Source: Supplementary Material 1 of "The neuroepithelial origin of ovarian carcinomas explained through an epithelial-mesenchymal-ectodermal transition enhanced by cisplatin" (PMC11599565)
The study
The authors expose human ovarian carcinoma cell lines (SKOV3, OVCAR-3) and primary cells from patient ascites to the chemotherapy drug cisplatin, and examine cell shape, gene expression and protein markers.

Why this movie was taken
It is part of the basic description of living cells in flat (2D) culture. The cells are most likely SKOV3 exposed to cisplatin (1-2 µg/ml, typically for about two weeks), but the file does not confirm the line or the treatment. It is a single transmitted-light view that looks like phase contrast. No fluorescent marker is mentioned for it, so bright halos and colour tints are probably optical and report no molecule. The file has about 483 distinct images, many repeated. Frame interval, total duration and scale are not given, and no clock or scale bar is visible in the first and last frames.

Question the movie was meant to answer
How do these cells and their extensions behave over time, and what contacts, if any, do they make with neighbouring cells?

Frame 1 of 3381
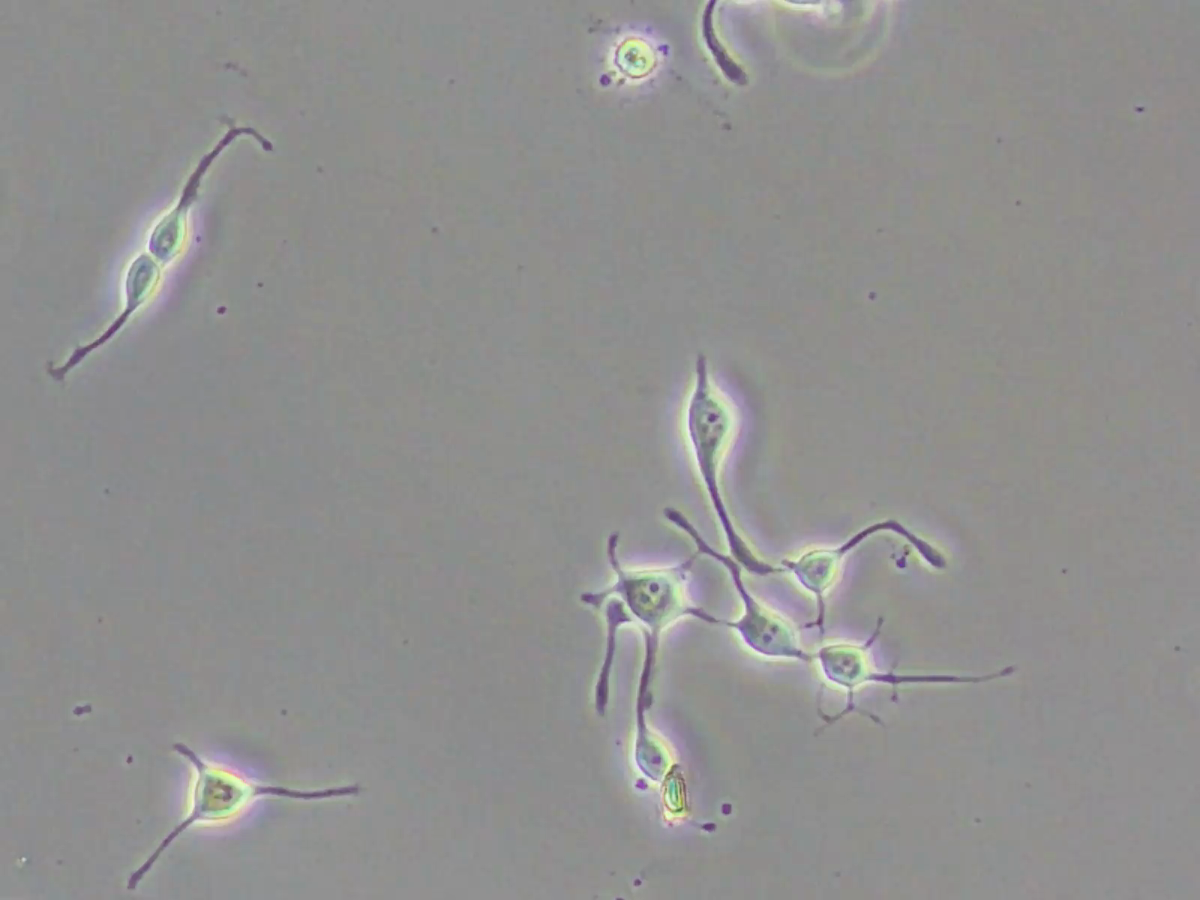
These are human ovarian carcinoma cells, probably SKOV3 survivors of cisplatin, living sparsely on a flat surface. In ordinary culture, SKOV3 cells spread broadly, with actin pushing out wide lamellipodia and cells packing into epithelial-like patches. Cisplatin crosslinks DNA, which typically kills dividing cells or stalls them, and survivors often change shape.

Here the cells have pulled their cytoplasm into small, thick bodies, whose edges therefore refract strongly, and extend one to several long, narrow processes, giving bipolar, tripolar and branched forms that resemble neurons. Such processes usually need microtubules for length and actin at the tips; several end in swollen or forked tips that could be exploring or anchoring, though one frame cannot separate growth from retraction fibres left by a shrinking cell. Nuclei with dark nucleoli remain visible in the larger cells, so these look intact, while a small round cell ringed by debris is probably dying or detached.

In the main cluster, processes reach neighbouring bodies and processes, forming a loose chain; elsewhere two cells sit end to end, perhaps daughters of one division, and a three-armed cell stands alone. Touching does not prove junctions or signalling. The film can test whether these contacts persist, carry tension or merely pass.

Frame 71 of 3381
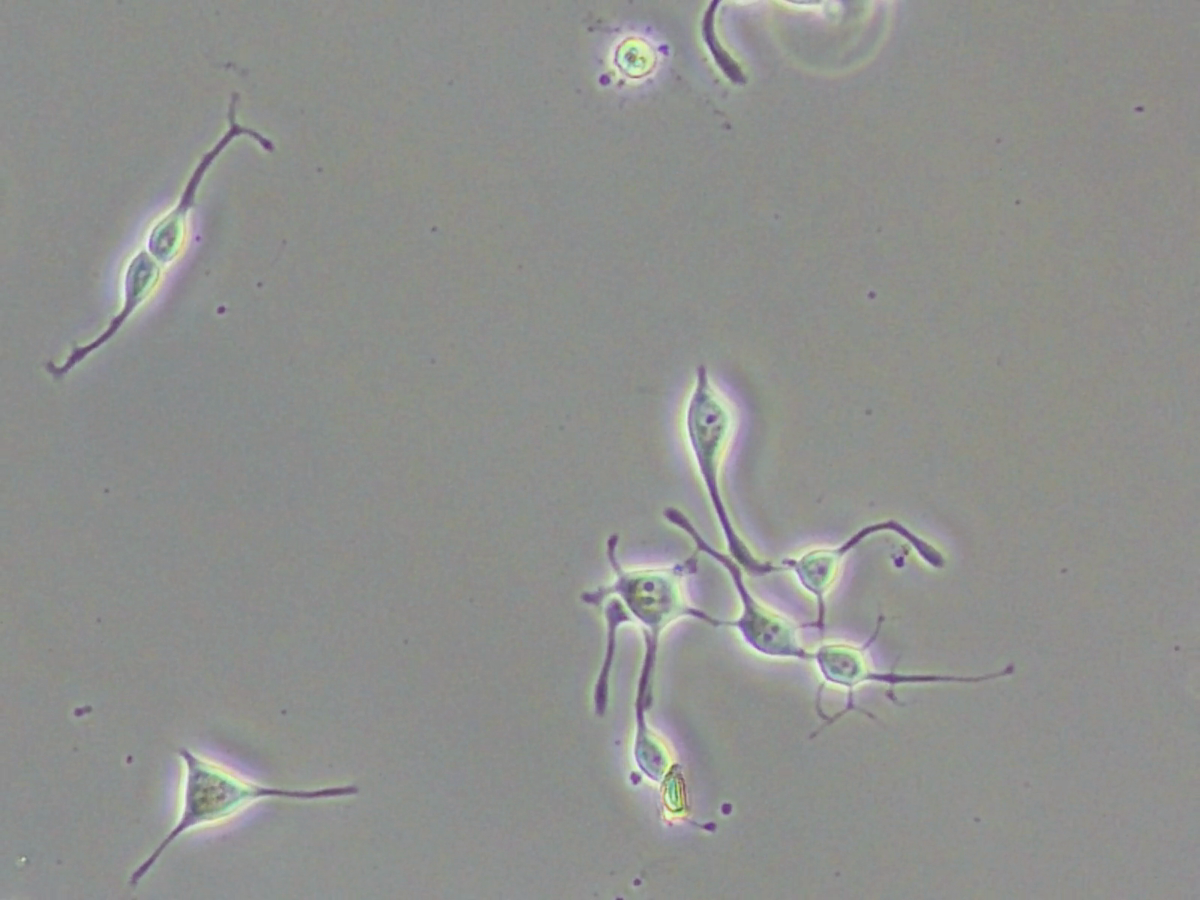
The solitary three-armed cell is changing shape over its own anchors. Its cytoplasm moves into its shortest arm, and late in the interval the body flattens into a broader triangle that nearly absorbs that arm, with a weaker bright rim because the cell is now thinner. The tips of its two longer arms barely move, so they are probably held by adhesions while actomyosin and local spreading shift the body.

In the end-to-end pair, a faint short spur already present at the bend of one process lengthens late in the interval into a thin branch, while the hooked branch stays. That is active protrusion, probably actin-driven, so this tip at least is not just a fibre left by retraction. The bipolar cell above the cluster shortens its free tip slightly while its opposite process keeps touching its neighbours.

The cluster's main contacts all persist, which suggests attachment, though nothing yet shows that they carry tension or signals.

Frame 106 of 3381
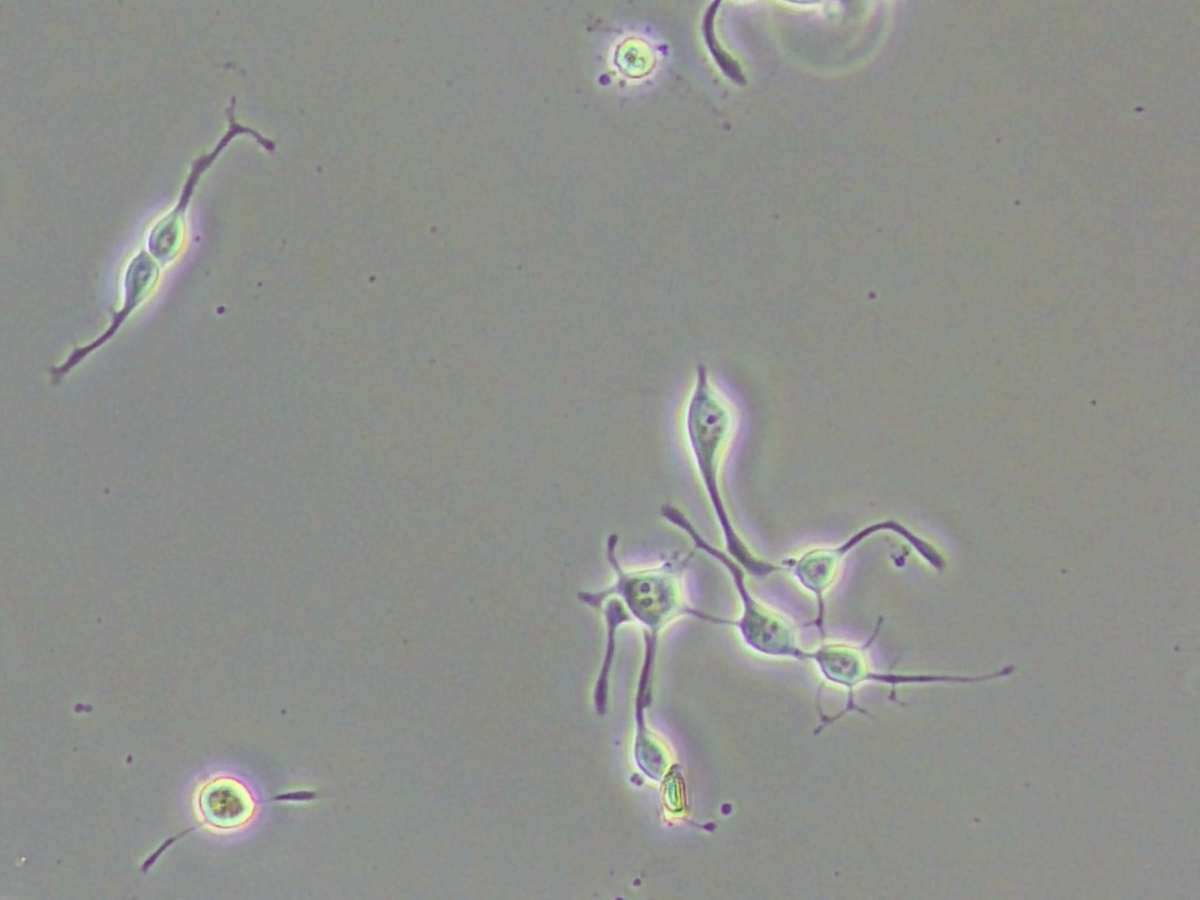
The solitary cell has abandoned its spread, three-armed shape and rounded up, probably to enter mitosis. Its short corner withdraws first, then the body contracts into a sphere with a strong bright rim as it thickens. The two long arms thin to threads where they join the body, leaving thicker distal segments, and their tips creep inward, the right-hand one most, so their anchors are yielding. In mitotic rounding generally, cells loosen focal adhesions while cortical actomyosin tension and osmotic pressure shape the sphere, and residual fibres can guide respreading. The smooth outline without blebs favours division over apoptosis, but no chromosome plate or furrow is visible, and stress-induced rounding or failed division after cisplatin remains possible. The spreading described earlier was therefore transient.

The cluster keeps its main contacts and the end-to-end pair keeps both terminal branches, with only small tip adjustments. The rounding is thus this cell's own change, not a culture-wide response.

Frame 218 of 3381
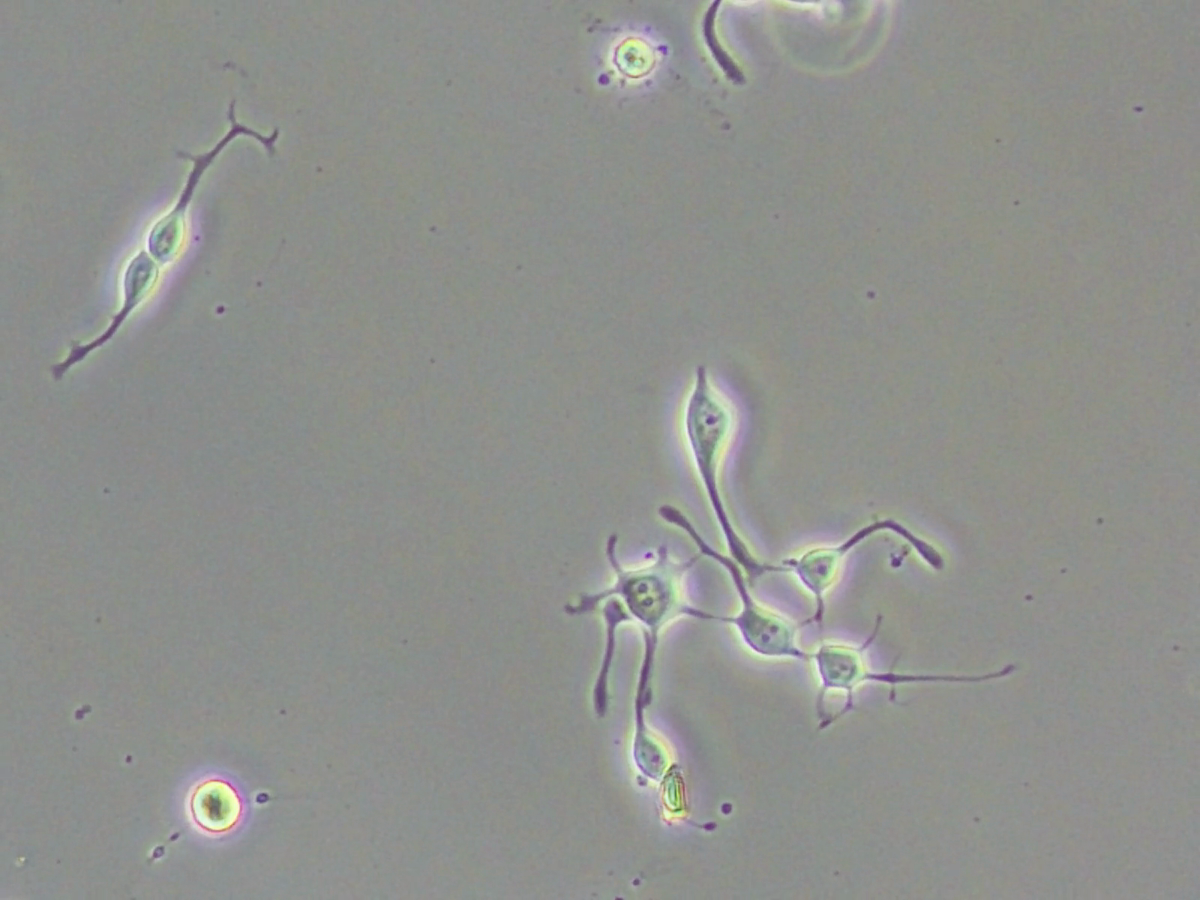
The solitary cell has completed its rounding, and the case for mitosis is stronger. Its two long arms empty toward the body: the swollen end of one slides inward early, then both collapse to small beads on faint threads, probably retraction fibres left on the substrate. The body becomes a sharper sphere, and its granular interior gives way to a compact, elongated dark mass near the centre. This could be condensed chromosomes gathering at a metaphase plate, but without a DNA label it is only suggestive. It stays round with no furrow through the rest of the interval, so delayed or failed division after DNA damage remains possible.

Elsewhere, processes keep remodelling at their tips. The upper cell of the end-to-end pair sprouts a short side spike from its shaft and splits its hooked tip, and the many-armed cluster cell lengthens its outward-facing process into open space. Such local protrusion is probably actin-driven. The cluster's main contacts still hold.

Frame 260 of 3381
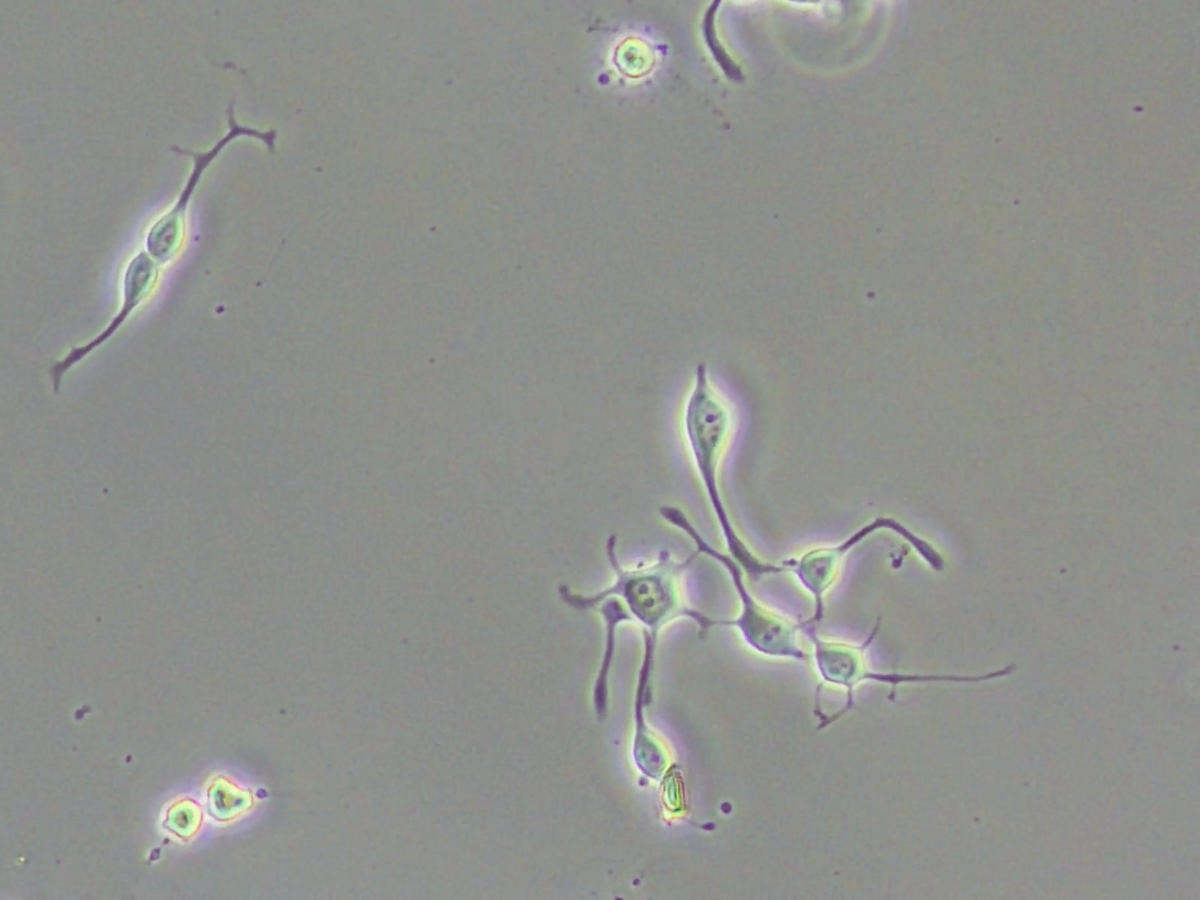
The solitary cell divides, which confirms that its rounding was mitotic and rules out the death or failed division left open earlier. It stays spherical for more than half the interval while its dark central mass sharpens into a bar. The cell then cleaves quickly, the furrow running parallel to the bar so that the two lobes separate at right angles to it, as expected if the bar was a metaphase plate. Each lobe contains its own dark streak lying parallel to its partner, probably a separated chromosome set in anaphase or telophase. An actomyosin ring presumably drives the furrow; a remaining midbody bridge cannot be resolved.

The daughters move apart toward the beads left by the mother's two long arms. In other cells, retraction fibres guide spindle positioning (PMC7614879), so her earlier shape may have set this axis. Both daughters soon turn angular, which could mean re-adhesion or the first bulging of the surface that often follows cytokinesis. If this culture received cisplatin, this cell could still divide, though daughter survival is untested.

In the cluster, the many-armed cell thickens and branches its process toward its neighbour while contact appears to hold.

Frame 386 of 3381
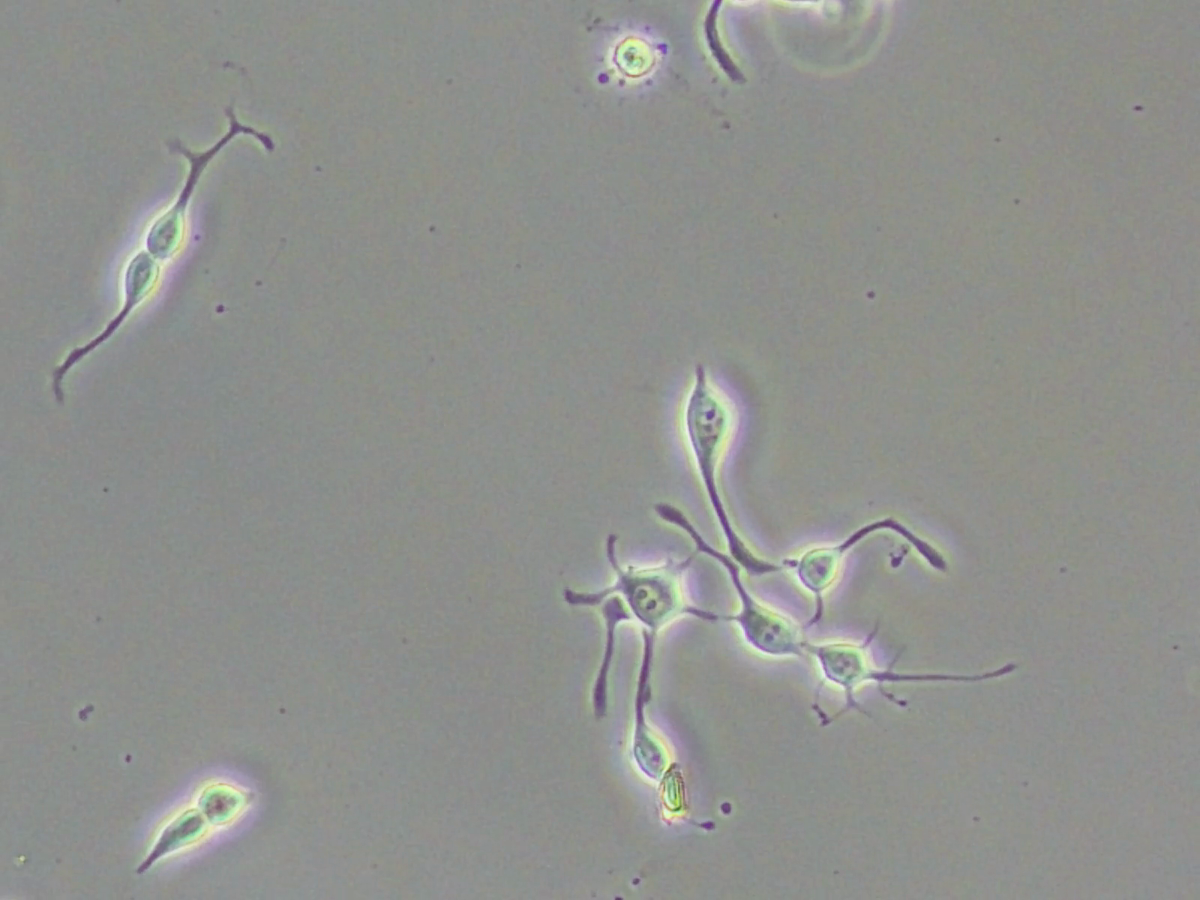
Both daughters bleb as they leave mitosis, but they recover at different speeds. One puts out a few small blebs next to its mother's bead while sending a tapered process along the line of her former arm; the process takes over the bead's position and keeps elongating as the blebs disappear. Its sister swells into larger rounded blebs, one of which engulfs the other bead, stays lobed for longer, then smooths and remains thick and round, with only a small point late on. Blebbing is common after cytokinesis, when cortical tension and internal pressure are still rebalancing; its reversal in both cells argues against apoptosis. The first process fits respreading along retraction fibres, as described in other cultured cells (PMC7614879), though the fibres themselves are barely visible.

The sisters also settle back against each other, so their separation was brief. Their end-to-end shape now resembles the older pair, supporting the idea that those are sisters too. Such contact may be inherited from division rather than sought out.

In the cluster, the large many-armed cell trims its branched process to a slimmer one still reaching its neighbour, and the cell with the long outward process sprouts extra spikes.

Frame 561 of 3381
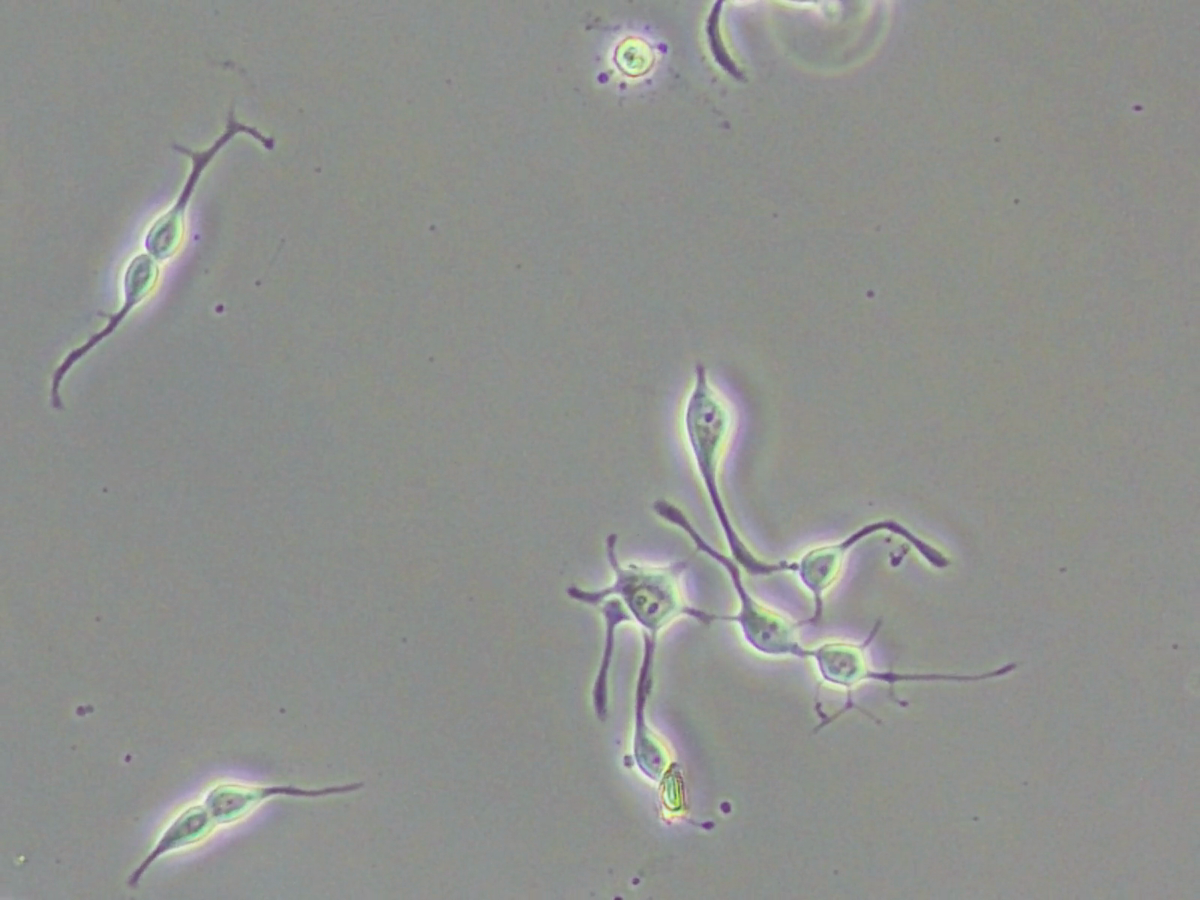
The slower daughter now leaves its rounded state and makes a process of its own, showing that its blebbing was a delay in post-mitotic recovery rather than death. A short, thick stub appears first on the side facing away from its sister, then draws out into a narrow arm. The arm retraces the mother's former long arm almost exactly and ends within about 5% of its old length, while the sister's tip lies where the mother's other long arm ended. Daughters of other cultured cells also reoccupy the mother's footprint along retraction fibres and adhesions that persist through mitosis (PMC7614879), which probably explains the match here, though no fibre can be followed under the new arm. Growth is fastest early and slows toward the end, as the body elongates and its bright rim weakens. Actin probably drives the tip while microtubules extend behind it.

The two bodies stay pressed together, each polarised away from the shared contact, recreating the older pair's form and strengthening the idea that those are sisters. The new arm reaches no neighbour, so a remembered track explains its direction better than a target does.

Elsewhere, the older pair's lower cell sprouts a small side spike, and the spiky cluster cell's side branches become thinner. The cluster's main contacts persist.

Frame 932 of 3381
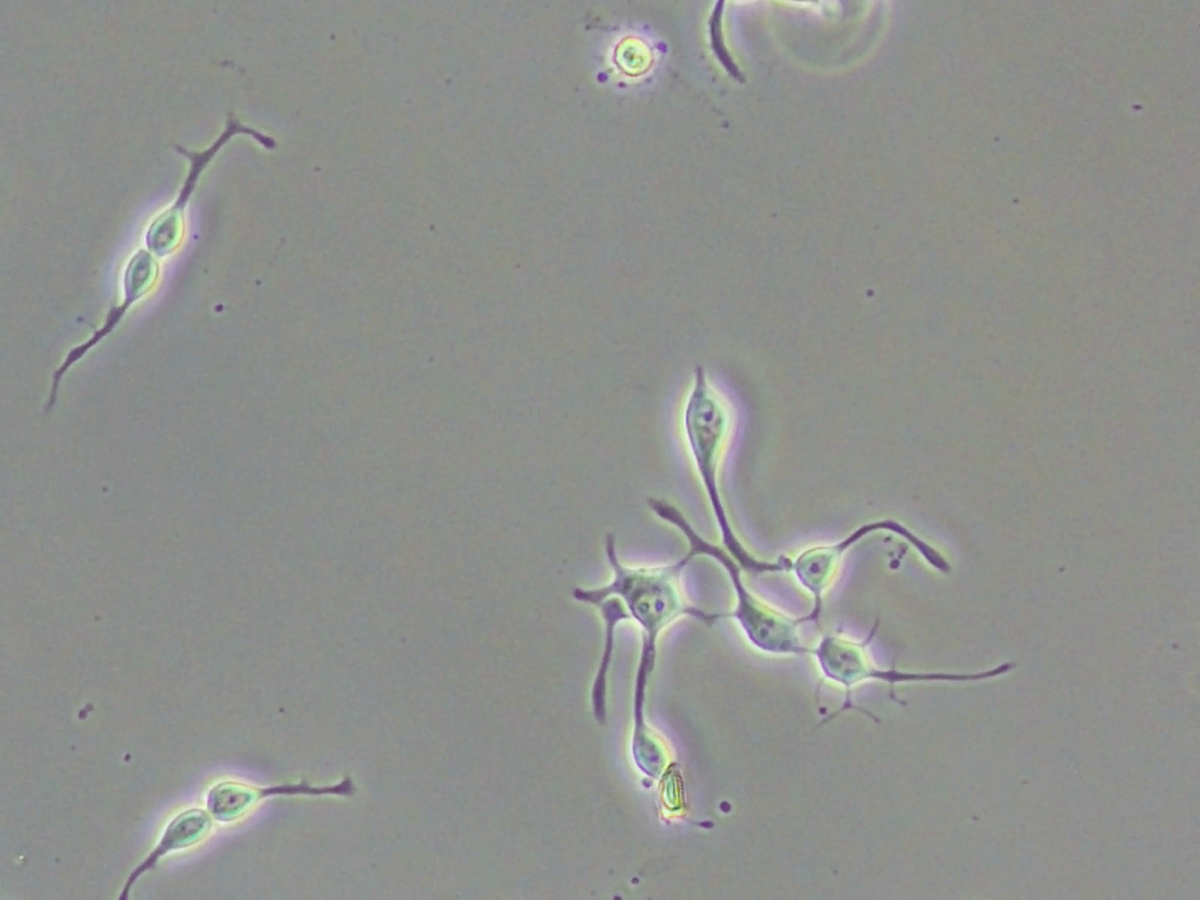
The cluster makes no clear new contact here, but one it already had fluctuates. A short side branch of the central cell's long upward process reaches toward a corner of the large many-armed cell from the start of the interval; the strand between them fades, darkens and partly breaks into dots before ending thicker. Cytoplasm moving in and out of the strand, or actin turnover within it, could do this. The central cell's process stays bent by roughly 15 degrees at the branch point and does not kink further as the strand thickens, so its shape gives no evidence that the contact carries tension. Meanwhile, the central cell's bridge to the spiky cell thins, so contacts strengthen and weaken independently.

The new daughters remain together, but the contact between their bodies narrows. One keeps lengthening its arm until the tip leaves the field. The other stops extending: its tapered tip flares, its shaft gains small irregularities, and the arm shortens slightly, probably a switch from outgrowth to local actin remodelling. In the older pair, the lower cell's tip extends while its shaft becomes knobbly.

